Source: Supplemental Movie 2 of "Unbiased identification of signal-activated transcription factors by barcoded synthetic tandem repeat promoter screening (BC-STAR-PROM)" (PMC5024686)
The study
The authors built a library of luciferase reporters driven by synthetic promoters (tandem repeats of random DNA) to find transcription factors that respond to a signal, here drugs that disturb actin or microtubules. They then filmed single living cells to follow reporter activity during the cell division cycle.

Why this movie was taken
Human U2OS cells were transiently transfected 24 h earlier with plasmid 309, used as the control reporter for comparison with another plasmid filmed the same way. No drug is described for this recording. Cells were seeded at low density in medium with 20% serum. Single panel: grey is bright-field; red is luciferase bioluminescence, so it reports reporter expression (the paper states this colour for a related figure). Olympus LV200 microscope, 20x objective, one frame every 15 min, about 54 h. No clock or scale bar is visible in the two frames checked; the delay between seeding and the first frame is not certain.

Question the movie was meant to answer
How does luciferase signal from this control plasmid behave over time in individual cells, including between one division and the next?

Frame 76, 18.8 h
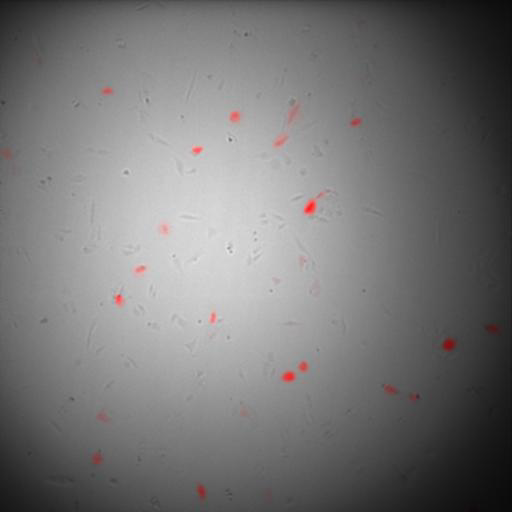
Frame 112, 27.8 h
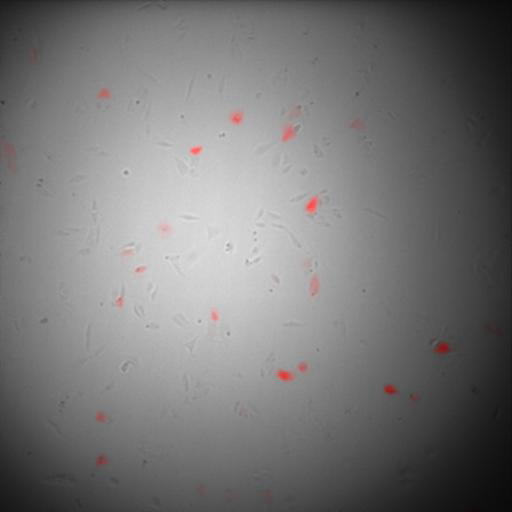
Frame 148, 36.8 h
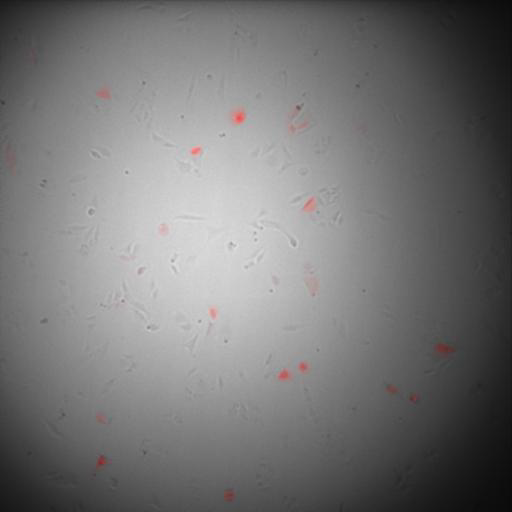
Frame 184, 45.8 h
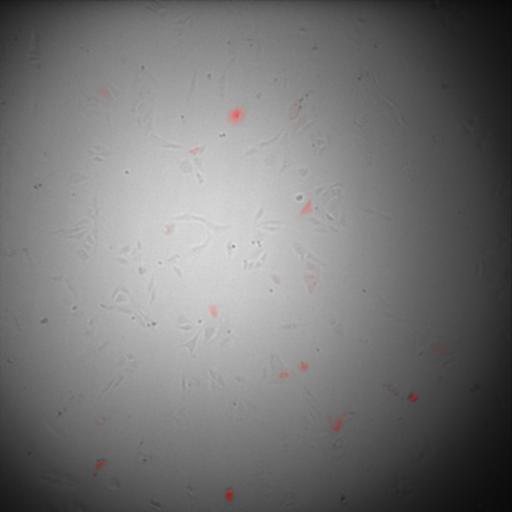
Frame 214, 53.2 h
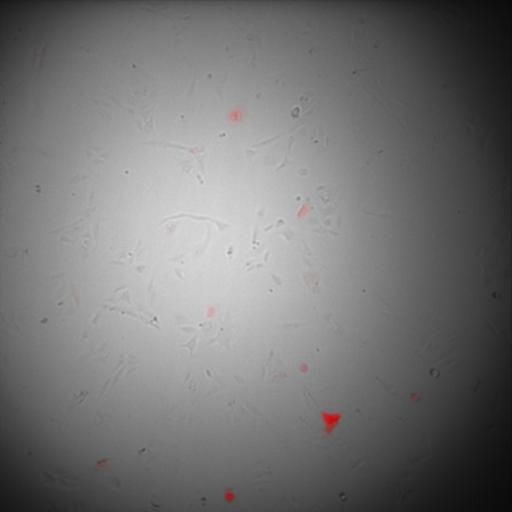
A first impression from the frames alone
Two kinds of inheritance: existing light is shared by both daughters, but light that appears after division is concentrated in one body. Seen: the 30.2 h division gives two comparable glowing dots and the 34.8 h division gives two glowing strands. After the 16.5 h cleavage the surge is mainly in one elongated body, with a much weaker patch above it, and after the 38.3 h cleavage only one body lights. Inference: cytoplasmic enzyme splits roughly evenly, while a few plasmid clusters may go to one daughter or enter only one nucleus. The authors' question about signal between divisions would then be confounded by uneven plasmid inheritance. Daughter identity is not proven in the surging cases.

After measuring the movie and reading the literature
Glow splits evenly; lopsided new glow unproven
In four of four measurable divisions of glowing cells, both daughters kept roughly similar light, whereas neither of the two examples said to show new light in only one daughter could be proven: one looks like two daughters lying side by side, and the parent of the other cannot be identified.

The test this idea needs, tracing both sisters while imaging plasmid DNA, cannot be run on these films. No plasmid is imaged and unlit cells are often lost. What remains is counting, and one-sided new light was proven in 0 of 2 claimed events.

Light present before division is shared. In 4 of 4 glowing divisions with separable daughters, two in this film and two in Movie 1, both daughters glow, mostly within 1.5-fold. Some readings are less even: 2.3-fold five hours after the 30.2 h division, 2.5-fold six hours after the 34.8 h division, and 1.9-2.0-fold late in one Movie 1 pair. Two further glowing cells rounded but their daughters could not be separated. This fits ordinary partition of a cytoplasmic enzyme, which I infer.

The 16.5 h example of one-sided new light rests on a mistaken identity. The weak 'patch above' is another cell that was glowing before the division, and the mother glowed too. The daughters flatten against each other and the bright body grows from both. Light rises on both sides of a pale seam. As a control I measured the same dip in eight other glowing bodies: at most 0.30, against 0.46-0.51 here at frames 82-91. Against this reading, the seam is gone by frames 116-120, and the part above the fixed line later carries 2-4 times more red. Fusion of the pair, movement or late inequality could explain that. I put two lit daughters at about 70%.

The 38.3 h example is undecided. Light starts 3.75 h after cleavage at the same site. Another cell cleaves about 23 pixels away, unlit cells cannot be followed, and the triangle's two parts brighten at different times. One daughter, both, or a neighbour are possible.

Movie 1 has a tempting one-sided case, but the lit body is probably a neighbour. Faint red is also cut to zero, so a dim sister could vanish. Sisters in the integrated-reporter Movie 3, the useful control, were not traced.

The paper shows the 34.8 h cell only to its cleavage (Fig. S7D). The nearest paper I opened, Haraguchi et al. (PMC8776997), already reports plasmid expression 2-5 h after mitosis, comparable in both daughters in most cells and often confined to one when late. Nothing here goes beyond that.

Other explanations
1. Plasmid inherited or imported by one daughter. For: known biology; the 38.3 h patch could be one cell. Against: 0 of 2 events shows an identified unlit sister. About 15% for the 16.5 h event, about 35% for the 38.3 h event (inference).
2. The late triangle is from the f164-165 division or is an undivided neighbour. For: cleavage about 23 px away, one arm reaches towards it, unlit cells untraceable. Against: onset only 1 h after that cleavage, and first light lies on the f154 site. About 25%.
3. Both f154 daughters are in the triangle. For: two parts with different time courses. Against: one cell changing shape gives the same. About 35%.
4. Furrow regression at 16.5 h, giving one binucleate cell. For: the seam is lost by f116-120. Against: two lobes for 7-8 h. About 15%, and it would also not be unequal inheritance.
5. Display threshold hiding a dim sister: the threshold is shown; its effect in these two events is untested.
6. Promoter activity tied to the cell cycle rather than copy number: the paper's integrated line bursts 5-7 h after cytokinesis. Not tested here.

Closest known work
Nearest opened: PMC8776997 (Haraguchi et al. 2022; passages read). In HeLa, with the same timing in U2OS, RFP from transfected plasmid appeared only after mitosis, 2-5 h after chromosome segregation (594 HeLa cells). Light was comparable in the daughters in most cells; in a small late fraction it was often confined to one daughter, reason unknown. Same: transfected plasmid, U2OS, both outcomes. Differs: plasmid imaged and many cells; here luciferase, few cells, some glowing before division.
PMC10559310 (exclusome, 2023; passages read): plasmid foci partition asymmetrically. Differs: images DNA, not reporter output.
PMC4932973 (Wang et al. 2016; not available; known through PMC8776997): transfected DNA clusters partition asymmetrically, biased to the younger centrosome.
Left as new: nothing beyond luciferase examples of even sharing.

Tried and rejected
Movie 1 (174,155): one of two touching bodies lights 0.5 h after a cleavage at f104 (peak red 29 at f106 and 126 at f109, against 0 and 9 below). This would favour the reader's idea, but on enlargement the lit body sits where a neighbour lay at f94-104, and the cleaved discs match the unlit pair; probable, not certain, so not counted either way. Movie 1 (488,455): rounding f68-71, two glowing lobes, identity unclear. Main (229,494): rounding f75-76, one glow from about f93, sisters untraceable at the edge; also a possible one-body case that I cannot decide. Main (448,342), (196,150), (10,155): the mitoses are in cells beside the glow. Main (120,300): no clear division of the glowing cell. Main (490,327) and Movie 1 (28,292): rounded while glowing, no valley to separate daughters. Seam control on (285,376) and (304,366): the window held both cells, so discarded. Movie 3: late bursts found, sisters not traced.

